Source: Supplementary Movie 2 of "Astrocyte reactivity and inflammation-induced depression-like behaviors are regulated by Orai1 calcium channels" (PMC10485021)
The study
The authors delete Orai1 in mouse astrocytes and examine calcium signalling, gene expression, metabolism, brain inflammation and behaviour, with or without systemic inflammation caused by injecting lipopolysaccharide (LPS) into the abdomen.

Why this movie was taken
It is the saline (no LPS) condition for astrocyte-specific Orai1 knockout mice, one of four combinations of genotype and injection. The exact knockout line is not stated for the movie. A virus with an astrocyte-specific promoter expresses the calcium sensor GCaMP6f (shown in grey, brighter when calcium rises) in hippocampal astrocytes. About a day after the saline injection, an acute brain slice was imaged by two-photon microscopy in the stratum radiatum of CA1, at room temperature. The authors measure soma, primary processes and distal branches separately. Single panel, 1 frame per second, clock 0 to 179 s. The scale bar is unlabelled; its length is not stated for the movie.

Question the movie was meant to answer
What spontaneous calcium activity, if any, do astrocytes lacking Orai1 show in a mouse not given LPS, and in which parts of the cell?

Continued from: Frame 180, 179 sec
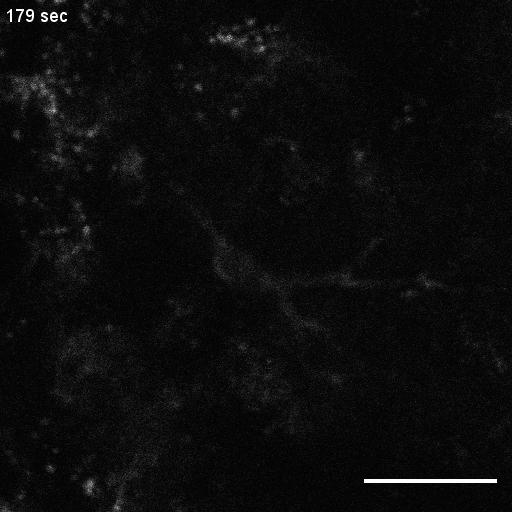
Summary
In astrocytes generally, Gq-coupled receptors make IP3, which releases calcium from the endoplasmic reticulum; pumps then clear it, and Orai1 is one route for refilling the store. Here, a CA1 astrocyte lacking Orai1 keeps producing brief, local calcium rises for 3 minutes. Its process fork lights strongly at 2, 102, 110, 154 and 176 s and more weakly at 87 s, each time losing most of its rise within 2-3 s. Its distal branch point fires 11 times (4, 24, 48, 57, 62, 79, 100, 112, 124, 157 and 166 s). It sometimes follows the fork (2-4, 110-112, 154-157 s), which suggests outward spread, but at 99-102 s it leads and the event runs inward to the fork. The shorter primary process (62, 102, 113-114, 147, 178 s) and the process at the soma's opposite end (36 and 98-100 s) fire too. The soma responds twice: modestly at 57-58 s, after fine processes at one end, and strongly at 117-119 s. A thick compartment, probably of a neighbouring astrocyte, is active at 36-41 s and again at 50-55 s. Store release with SERCA recapture and non-Orai1 entry probably sustains this, but the movie cannot separate these sources.

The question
Spontaneous activity clearly persists in this astrocyte without Orai1 or LPS. It is most frequent in distal branches, recurs in primary processes every few tens of seconds, and appears twice in the soma. The movie therefore answers whether and where activity occurs for one cell. It answers only partly for the genotype: reduced frequency, size or duration cannot be judged from it. In two of the three companion recordings a soma rises several-fold for several seconds to over 10 s, and in the third the soma stays silent; their genotypes and treatments are not labelled here, so they show how much single cells vary rather than supply a matched control. Many distal spots have no traceable parent cell. Abrupt focus shifts are unlikely, since fixed puncta stay equally sharp, but soma and puncta dim slowly, so bleaching or slow focus drift may affect comparisons between early and late events.

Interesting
The fork and the distal branch point seem to trade calcium events in both directions. Each may be a trigger zone, rich in IP3 receptors or beside an active synapse. I am confident of the recurrence, moderately so of the coupling, and not of the cause. In wild-type CA1 stratum radiatum, spontaneous astrocyte events persist when neuronal firing is blocked and partly depend on external calcium (PMC5501536), so intrinsic triggering and other entry routes are credible. Faster volumetric imaging and an IP3R2 knockout would test it.

Fork and shorter-process events stop short of the soma, even when they move toward it. In other work, astrocyte somas respond only when enough of the arbor is active (about 23% in cortex, PMC11649242), and hippocampal signals spread inward conditionally (PMC11089000). The soma's near-silence may therefore be normal. Confidence is low, with two somatic events. Uncaging IP3 in single processes would map which ones recruit it.

The neighbour's thick compartment stays raised for about 5 s, longer than the central cell's fork. Larger volume, weaker clearance or non-Orai1 entry could explain this, and its knockout status is assumed. Confidence is moderate for duration, low for mechanism. Checking Orai1 loss cell by cell, then removing external calcium or blocking SERCA, would help; event-by-event comparison with controls would test slow refilling.

